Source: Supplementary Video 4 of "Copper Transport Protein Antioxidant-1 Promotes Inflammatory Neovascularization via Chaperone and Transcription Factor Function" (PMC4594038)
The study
The authors compare wild-type and Atox1 knockout mice, and cultured endothelial cells with Atox1 depleted, to ask what Atox1 does in inflammation and blood vessel growth.

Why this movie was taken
It is one of four intravital recordings, apparently two mice per genotype (wild-type and Atox1 knockout). The file does not state the genotype; by file order this may be a knockout, but that is unsure. TNFα was injected into the scrotum of an anaesthetised mouse, and three hours later the cremaster muscle was exposed and its postcapillary venules filmed with a 60x objective. Single panel: grey is presumably the bright-field image of the tissue; red is presumably the fluorescence of infused Alexa Fluor 647 anti-Gr-1 antibody, which marks neutrophils. There are 361 frames, about 0.5 s apart, and the printed clock runs from 0 to about 3 min. Scale bar 10 µm. The vessel borders are not labelled.

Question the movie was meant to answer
How do labelled neutrophils behave at the wall of a TNFα-inflamed venule in this mouse?

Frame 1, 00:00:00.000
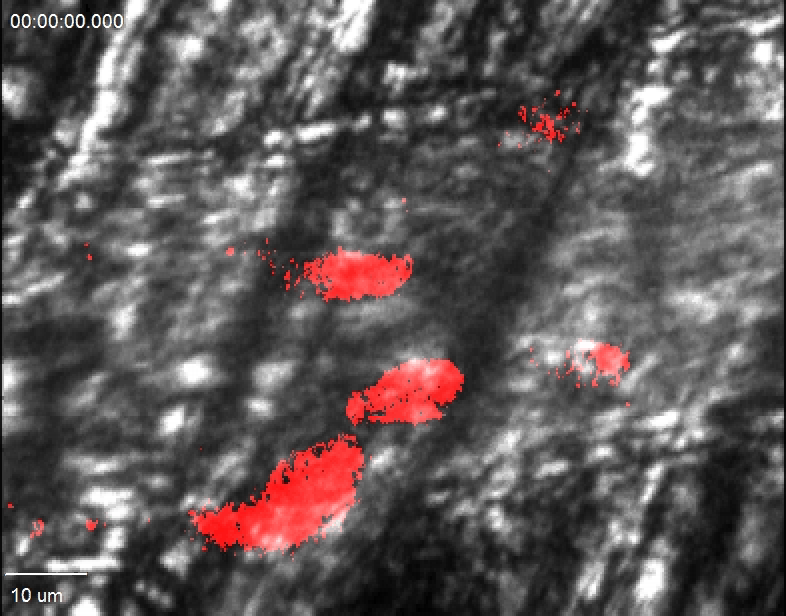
A venule in the cremaster muscle is three hours into a TNFα response, and neutrophils are present along it. In such venules, TNFα is known to drive endothelial cells, largely through NF-κB, to display selectins, ICAM-1 and VCAM-1. Flowing neutrophils roll on the selectins, chemokines activate their β2 integrins, and firm binding to ICAM-1 lets them arrest, crawl and sometimes cross the wall. Atox1 hands copper to the secretory-pathway pump ATP7A and also acts as a transcription factor (PMC5036036), so losing it could alter how adhesive the endothelium becomes, or the neutrophils themselves. This movie tests the outcome: do cells stop, roll or let go?

Striated muscle borders a smoother band about 45 µm wide on both sides; this is probably the venule, and all five Gr-1 signals lie within its outline, though one view cannot place them inside or outside the wall. Three strongly Gr-1-positive bodies lie close together. Two are oval and about 13–15 µm long, and the third, over 20 µm with a narrow extension, is either one spread cell or two touching. Elongation would suit neutrophils that are attached and deformed by flow or crawling, but one frame cannot separate these from rolling. Two weaker, fragmentary signals probably come from cells out of focus or lightly labelled. Gr-1 antibodies can also mark some monocytes.

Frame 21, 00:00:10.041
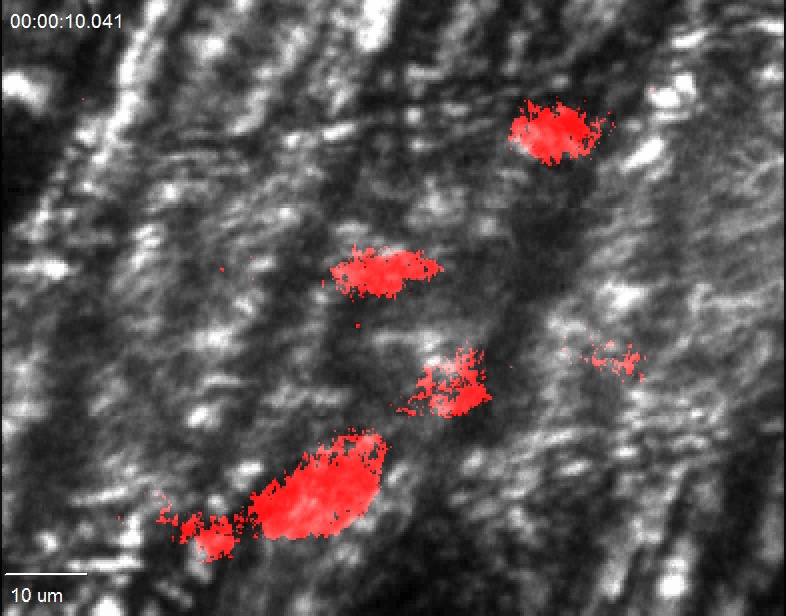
Several neutrophils hold onto the wall of a flowing venule and probably creep along it instead of being swept away. Between the two muscle borders the fine texture rearranges at every half-second step while the muscle itself holds its pattern, as blood streaming past would. Against that flow, over the first 8.5 s, the fronts of the three strongest Gr-1-positive cells advance only about 2–3.5 µm in roughly the same direction, around 0.2–0.4 µm/s. That is slower than typical selectin-mediated rolling, usually several µm/s, and closer to integrin-dependent crawling, where Mac-1 grips ICAM-1 while actin pushes the front. Very slow rolling remains possible over so short an interval.

The largest body leaves its narrow end behind, and a gap opens between them. This favours two touching cells, though a stretched uropod linked by a thin, weakly labelled tail could look similar.

A faint cell further along strengthens into a body about 11 µm wide with little sideways movement, probably as it enters focus. The tissue then shifts by about 3 µm in the last frame, so the middle cell's dimming there need not mean detachment or loss of Gr-1.

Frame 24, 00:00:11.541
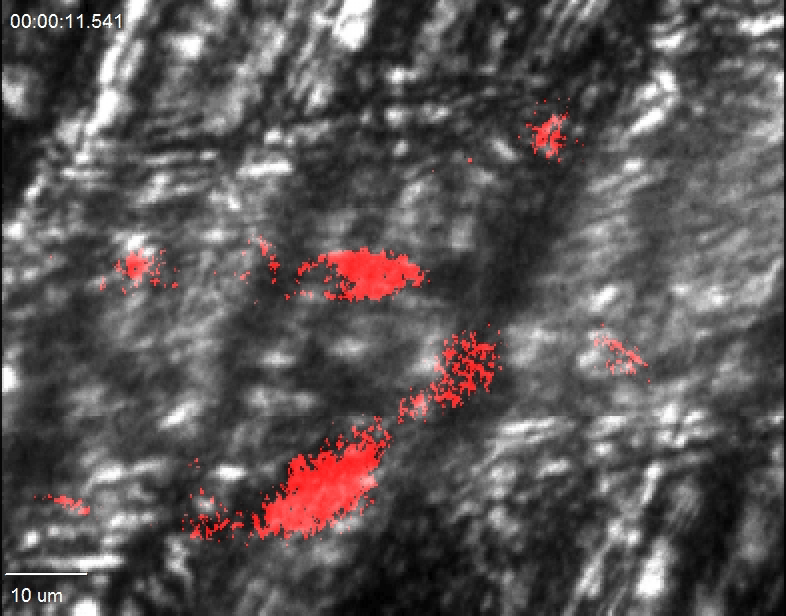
The neutrophils show no convincing sign of letting go or speeding up during these 1.5 s. Most of the change probably comes from the muscle moving through focus: within one half-second step the tissue texture changes and shifts by about 2 µm, while the uppermost cell shrinks to fragments, the weaker cell in the middle becomes patchy, and faint Gr-1 signals appear behind the others. The oval cell moves back by about the same amount as the tissue, as an attached cell would, and the largest cell stays within a few micrometres of its place. Fading therefore does not show detachment here.

Because some cells fade as others emerge, the neutrophils probably sit at different depths, as they would around a curved venule wall, although some could lie outside it. The oval cell now has a ragged rear extension, possibly a low-lying uropod. Weak signal again bridges the largest cell and its trailing fragment, so my earlier case for two separate cells is weaker; a thin tail is equally plausible.

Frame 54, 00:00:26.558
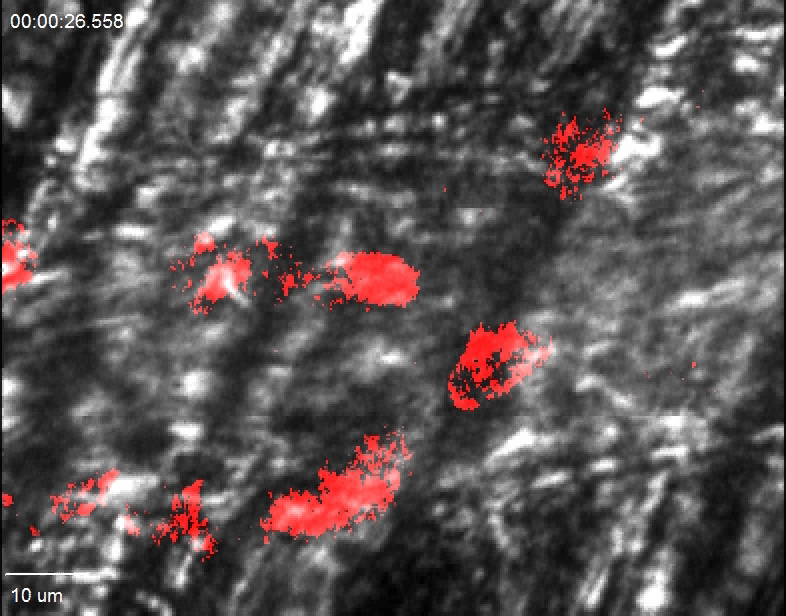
The venule wall still holds its neutrophils, but they move unequally: some are nearly arrested while others creep. Over 15 s the oval cell gains less than about 1 µm, with its patchy tail still behind it. The middle cell and the uppermost cell each advance roughly 3–4 µm, about 0.2–0.3 µm/s, against tissue that shifts little. This steady pace supports integrin-based crawling over rolling, probably with each cell balancing new adhesions in front against release behind. The largest cell keeps its rear almost fixed while its body narrows and its front edges forward.

The uppermost cell's Gr-1 signal recovers within 2.5 s, confirming that its fading was focus, not detachment. The fragment behind the largest cell stays put as the gap widens to several micrometres, so a separate neutrophil is again likelier than a tail.

More cells appear upstream: one enters the field, and a weak signal closes on the oval cell, perhaps at 0.6 µm/s, though its identity is uncertain because it briefly vanished.

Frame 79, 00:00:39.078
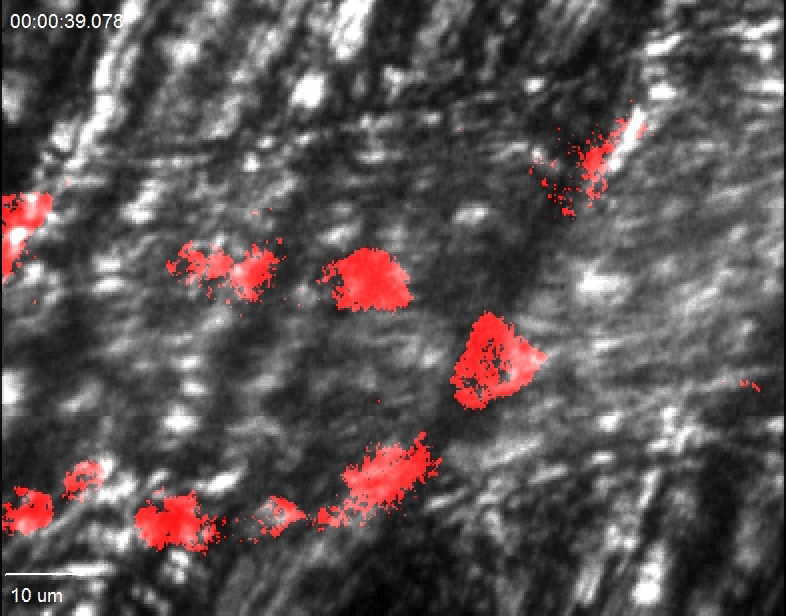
The largest neutrophil now shows the clearest crawl so far: its front advances about 4 µm in 12.5 s, roughly 0.35 µm/s, while its rear stays put. By 33 s the rear half has thinned to a strand, and by 37 s it reads as separate pieces behind a shorter body. This suits a uropod whose integrin bonds release slowly while actin keeps pushing the front. The tail may have been shed, may be too thin to register above the display threshold, or may be a second cell.

Just behind it, the weak fragment fills into a compact body about 8 µm wide without advancing, supporting a separate neutrophil.

The oval cell loses its trailing signal and becomes more compact with no forward gain, probably by retracting its tail. The middle cell also stalls, becoming triangular, so crawling here is intermittent. The upstream signal approaching the oval cell does not stop but slows to about 0.15–0.2 µm/s, as a second, weaker crawler would. Two neutrophils are more visible at the upstream edge, and no tracked cell clearly detaches.

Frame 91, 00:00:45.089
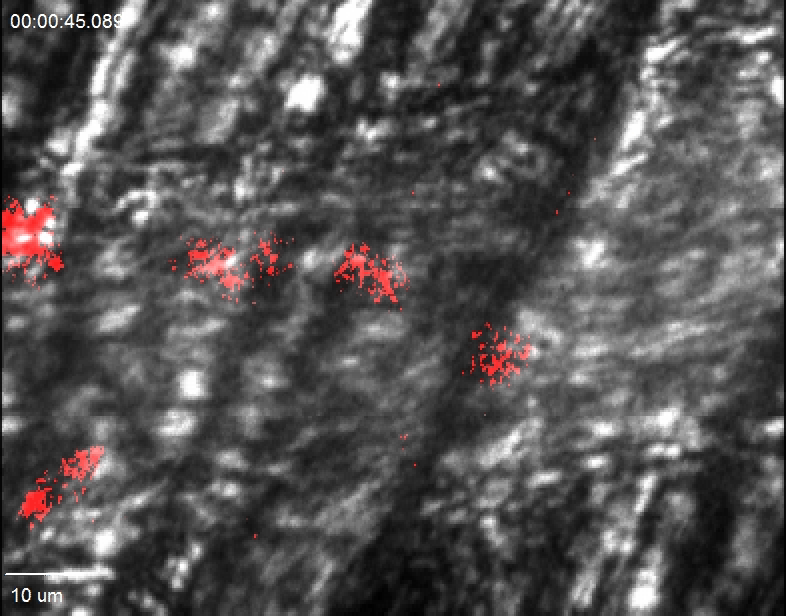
The neutrophils mostly hold in place for the first 5 s, consistent with firm integrin adhesion. The oval cell, the largest cell and the compact body behind it stay within about 1 µm, while the middle cell only sharpens its front by a similar amount. The exception is the cell at the upstream edge, whose front creeps in by about 3 µm, roughly 0.6 µm/s, so crawling and near-arrest coexist on this wall.

Within the last half second, the largest cell and its followers vanish together, and the oval and middle cells thin to speckles in place. The bordering muscle hardly changes at this step, and texture inside the venule always changes because blood flows there, so neither proves a focus shift. But no cell is seen travelling away, and simultaneous loss across the whole field is far likelier to be optical, perhaps a small movement in depth during the fluorescence exposure, than collective release. The uppermost cell had already been fading gradually, so its fate is open.

The weak body behind the oval cell contracts to about half its length as if retracting its tail, but spreads again with the loss of signal, so depth may explain that too.

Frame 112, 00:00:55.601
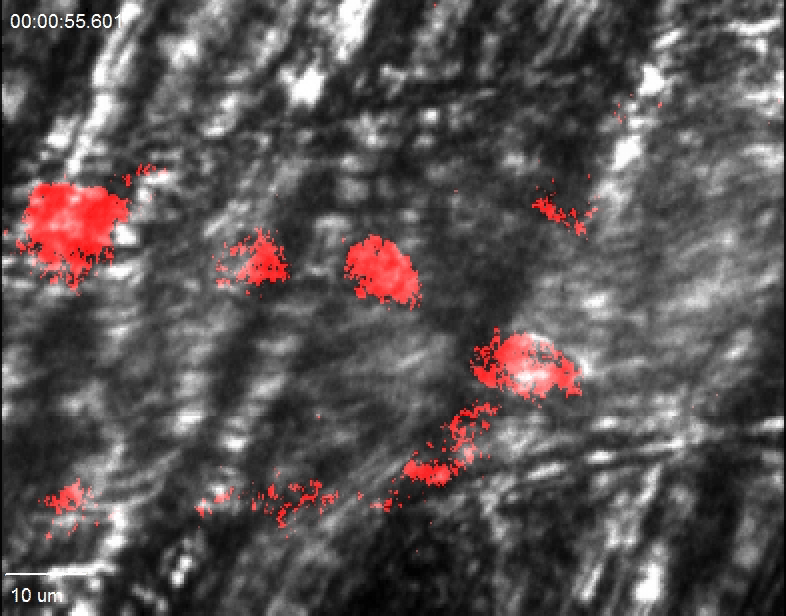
The neutrophils are still attached: the collective disappearance was optical, not release. By 47 s the oval cell, the middle cell and the row with the largest cell have all reappeared close to their earlier places. The uppermost cell is the exception: the weak signal now nearest to it lies about 7–8 µm from its last clear position, toward the middle cell, so it may be the cell's far end, the cell after a rearward move, or another neutrophil.

The upstream cell is a clear crawler. From 47 to 55.6 s its front advances steadily by about 4 µm, almost 0.5 µm/s, bringing a body about 10 µm wide into view. Such a pace suits actin-driven crawling with rapid integrin turnover, although very slow rolling would look similar.

The largest cell's patchy front body moves at a similar pace, about 5–6 µm forward, though changing focus makes its speed uncertain. The weak body behind the oval cell gains about 2–2.5 µm and closes on it, while the oval cell moves about 1 µm. The middle cell's front also stalls as its rear draws in by about 1.5 µm, consistent with uropod retraction. The lower upstream cell fades without visibly leaving, again probably because of depth.

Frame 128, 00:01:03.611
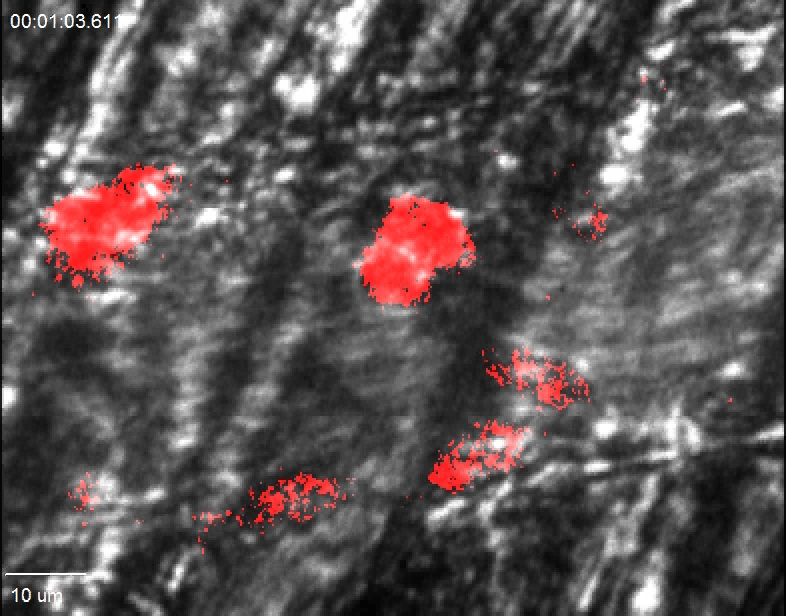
Most neutrophils stay attached, but one lets go and is caught again within about 1.5 s. Until about 1:01 the weaker cell behind the oval cell only creeps. It then moves through successive positions, first about 2–4 µm per half second and bridging to the oval cell, then more than 10 µm in a single step, passing beside the oval cell and stopping against its far side. It covers nearly 20 µm in all, about 13 µm/s on average, its old site is empty, and the muscle drifts by less than 1 µm. That is a rolling-like speed, so its integrin bonds probably gave way under flow, with selectins or the contact with the oval cell helping it re-engage. The result is a two-lobed body about 15 µm long, best read as two neutrophils in contact.

The upstream cell keeps crawling, its body about 3–4 µm further on. Its narrow leading projection comes and goes, so it probably lies at another depth. The largest cell's followers fade and return, again through focus, and the nearer one now forms a compact body about 3 µm ahead.

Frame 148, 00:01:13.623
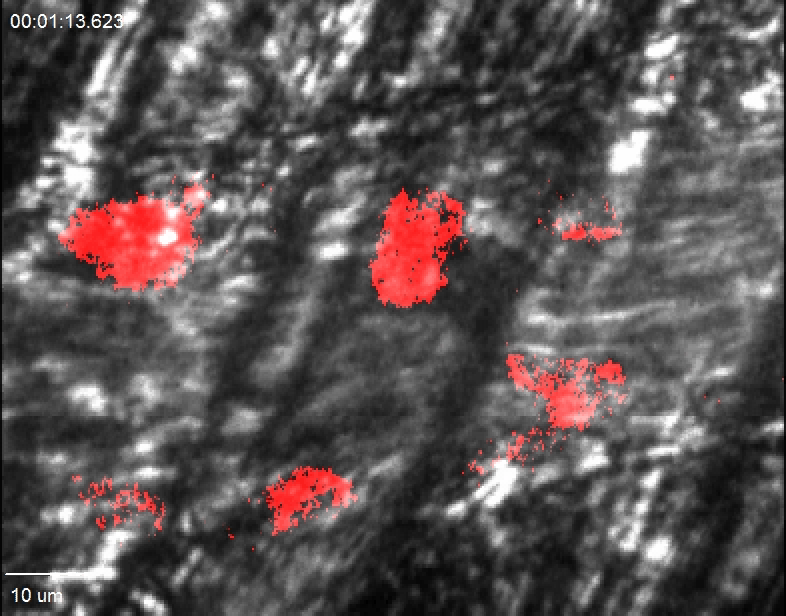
The neutrophils keep crawling on firm grip rather than letting go. The neutrophil that slipped has been held again for 10 s: the two-lobed body stays within about 1–2 µm, and its lobes fade unequally, as two cells in contact at slightly different depths would.

The upstream cell shows how a crawl is assembled: its front gains about 3–4 µm while its rear narrows to a point and draws in by about 2 µm, mostly late. This suits actin-driven protrusion followed by uropod release. The middle cell moves again after stalling, its front advancing about 0.4 µm/s as it broadens.

The foremost cell of the lower row creeps about 1–2 µm toward the middle cell while thinning to specks. By 1:13 a patchy string joins its last position to the middle cell, whose signal has about doubled, so it may have reached that cell or slid beneath it; loss of focus or descent through the wall cannot be excluded. The cell behind it loses its trailing fragments without forward gain.

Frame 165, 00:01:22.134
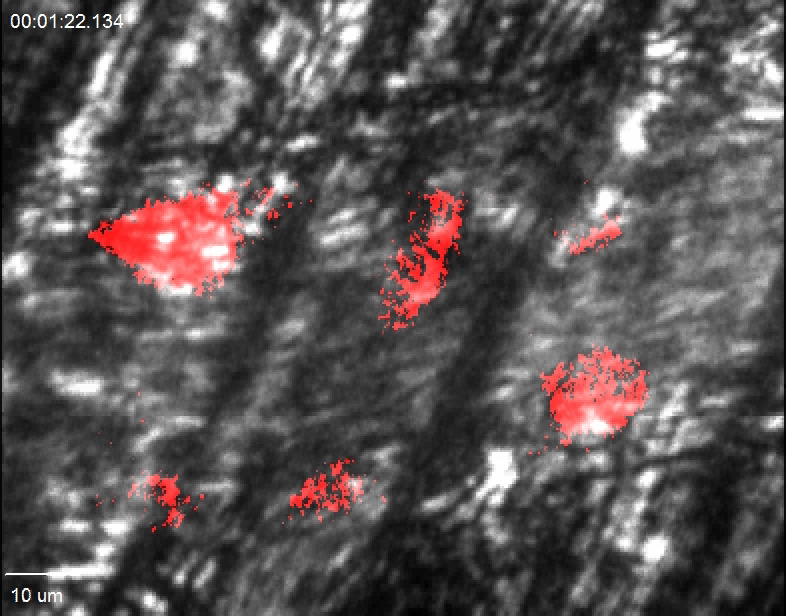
The neutrophils keep crawling on a firm grip, and the upstream cell now moves as a coordinated whole. Over 8.5 s its front gains about 4–5 µm and its pointed rear about 4 µm, around 0.4–0.5 µm/s, so integrin release behind nearly keeps pace with actin-driven advance in front. Tissue drift is far smaller. Faint Gr-1 specks persist a few micrometres ahead of it, perhaps a second neutrophil lying at another depth.

The middle cell rounds into a body about 12 µm across: its front advances nearly 3 µm and its rear about 4 µm, consistent with uropod retraction. The patchy signal trailing from it flickers, then disappears by 80 s. That signal could have been its tail or the remains of the fading foremost lower-row cell, whose fate is still unresolved.

The two-lobed body keeps its far end fixed while the near end extends 2–3 µm across its neighbours' direction of travel, then thins into a patchy strip. One of its two cells may be stretching or crawling sideways, but one leaving focus could look similar. The lower-row cells creep slightly through fluctuating signal, and none visibly detaches.

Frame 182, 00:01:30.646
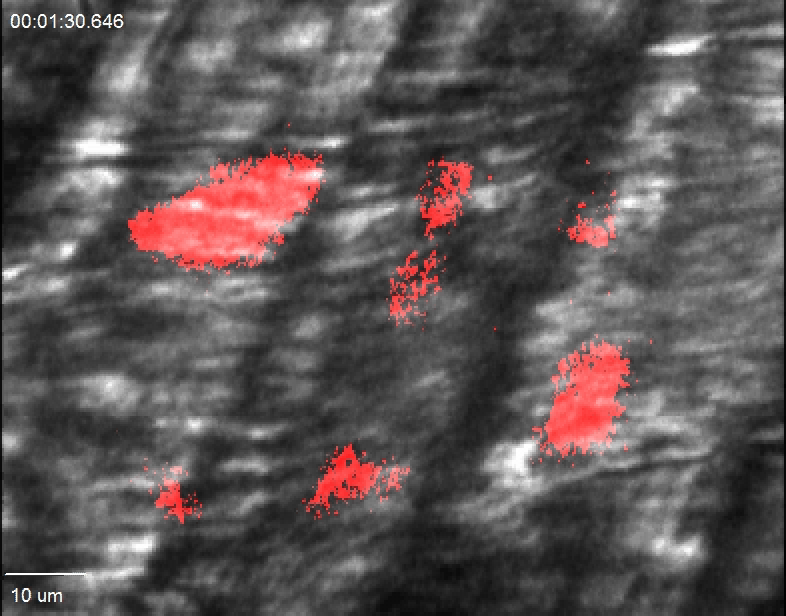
The neutrophils remain attached, and the upstream cell crawls up to another neutrophil. Before a final tissue shift smears the image, its pointed rear advances over 3 µm in 7 s, close to 0.5 µm/s. The faint patch that had stayed a few micrometres ahead fills in from 1:26 and joins the body, so the continuous signal lengthens to about 24 µm. Its area rises by roughly a third at the same time, from about 140 to 190 µm², more than one cell's protrusion should add; a second neutrophil in contact is therefore likelier than a broad lobe pushed out by the first.

At 1:25 most cells thin or fade together, then return in place within about a second, so an optical loss again explains this better than detachment.

The two-lobed body pinches at its waist and ends with a gap of about 2 µm, as two neutrophils parting would. The middle cell stalls, narrowing along its earlier path while lengthening across it, perhaps re-spreading or reorienting. The forward lower-row cell gathers into a compact body and gains about 2 µm, while its follower and the uppermost signal hardly move.

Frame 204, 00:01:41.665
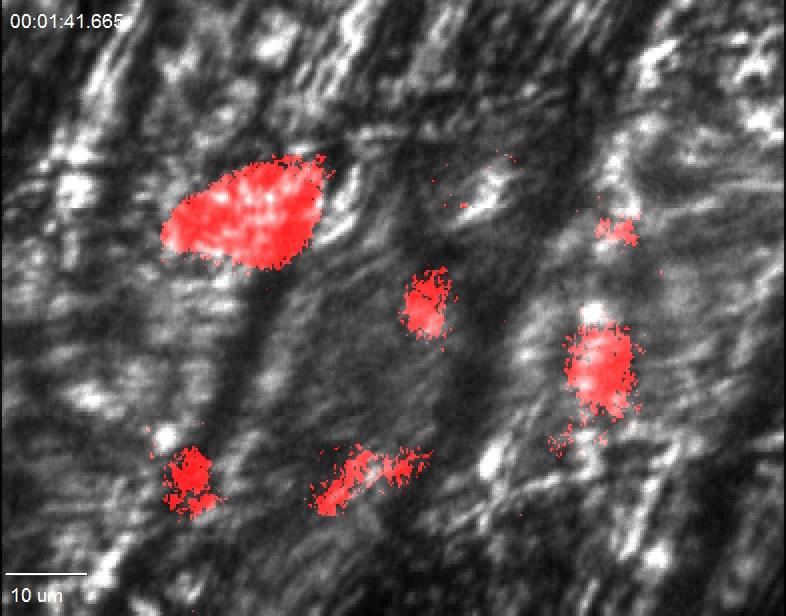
The neutrophils keep their grip, and the upstream cell seems to close up on the neighbour in front of it. The pair's front gains less than 1 µm in 11 s while the pointed rear advances about 4 µm, so the joined signal shortens from about 24 to 20 µm. The rear keeps the pace it had before contact, which suits a crawler catching up with a nearly stationary cell and overlapping it; a single cell contracting behind a stalled front would look similar.

The forward lower-row cell does the opposite: its front extends 2–3 µm while its rear hardly moves, stretching it into a patchy strip. Its follower advances about 2 µm.

The middle cell shifts 3–4 µm across its earlier path, leaving fragments behind, as a turning cell retracting its tail would.

Of the two lobes, the one that arrived in the slip fades gradually to specks by 1:38 without travelling away, while the other strengthens and compacts. The fade comes in fairly stable tissue, and a rounded, bright patch remains in bright field beside the site, so the cell may still be there with its label weaker or out of focus. Descent through the wall is possible too.

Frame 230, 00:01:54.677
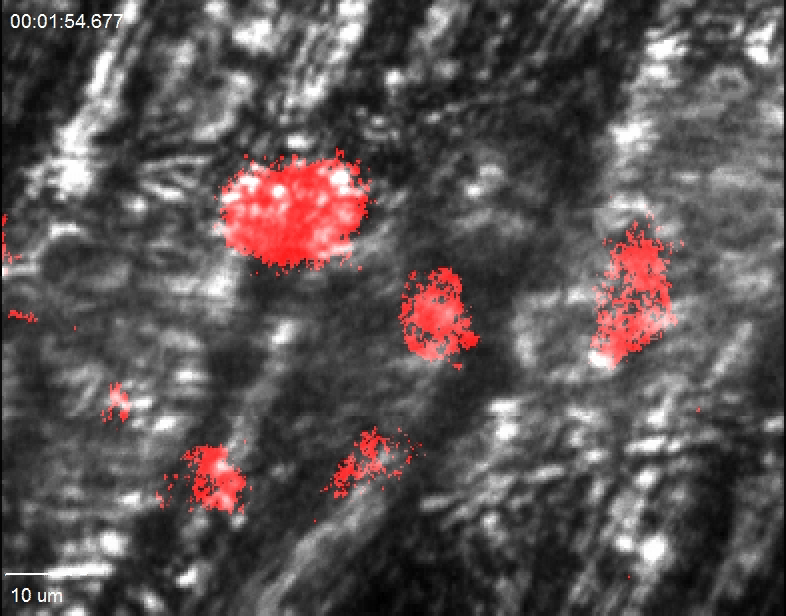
The neutrophils still crawl under firm grip, and the upstream cell's signal travels through the pair. Its rear keeps advancing almost evenly, about 8 µm over 13 s or 0.6 µm/s, and loses its point, so by 1:48 the joined signal is rounded and only about 18 µm across, as two largely overlapping neutrophils would look. The front, nearly still before, picks up at the same time and gains about 6 µm, mostly after 1:48. The crawler is probably passing over or beside its neighbour and beginning to emerge ahead of it; a single cell whose protrusion resumes once its tail has let go is the alternative.

The middle cell continues its turn. Its body moves perhaps 5 µm toward the uppermost signal, and the fragments behind it fade, as retracted or shed tail would. Their signals join by the last frame, suggesting contact, although a focus change there could exaggerate it.

The surviving lobe widens gradually from about 6 to 9 µm in place, through spreading or rising into focus; the other lobe does not return. The lower-row follower's front creeps 3–4 µm, while the forward cell's front barely advances. Weak signals near the upstream edge may be arriving or deeper neutrophils. No tracked cell visibly detaches.

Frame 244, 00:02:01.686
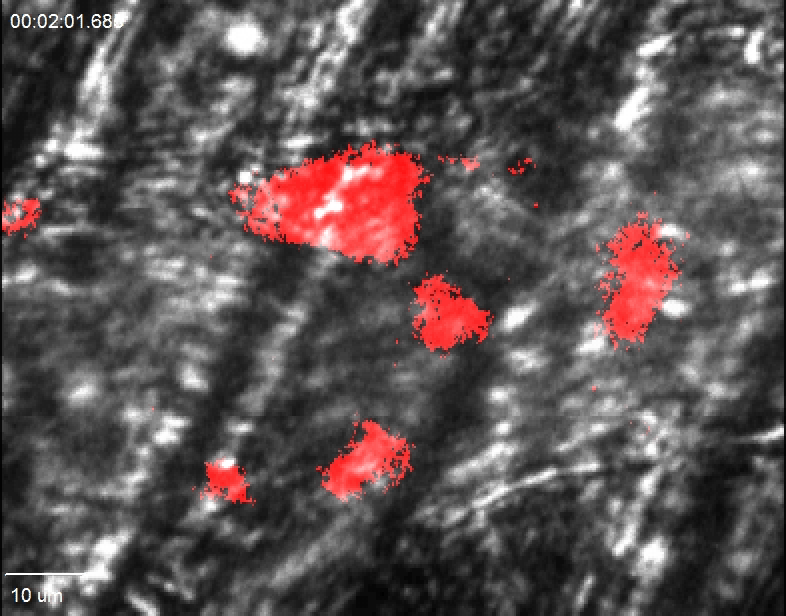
The upstream neutrophil emerges ahead of the cell it has been overlapping, and its front moves faster than before. From 1:55 the front advances almost continuously, gaining about 7 µm by 2:01, or roughly 1 µm/s, while the rear of the joined signal gains only about 1 µm. The rounded body therefore becomes a wedge about 25 µm long, broad in front and tapering behind. The stationary taper is probably the neighbour, left in place as the crawler pulls clear, though an anchored uropod of one stretching cell would look much the same. Its gap to the surviving lobe cell shrinks from about 6 to 3 µm, and that cell shifts only 1–2 µm.

The joined middle and uppermost signals do not separate. Their lower end draws in about 2 µm, so this may now be one elongated neutrophil rather than two in contact.

The forward lower-row cell almost vanishes at 1:55 but returns in place by 1:57, again pointing to focus. Its follower shrinks with little advance. Another neutrophil probably creeps in at the upstream edge, its front gaining perhaps 4 µm. No cell visibly detaches.

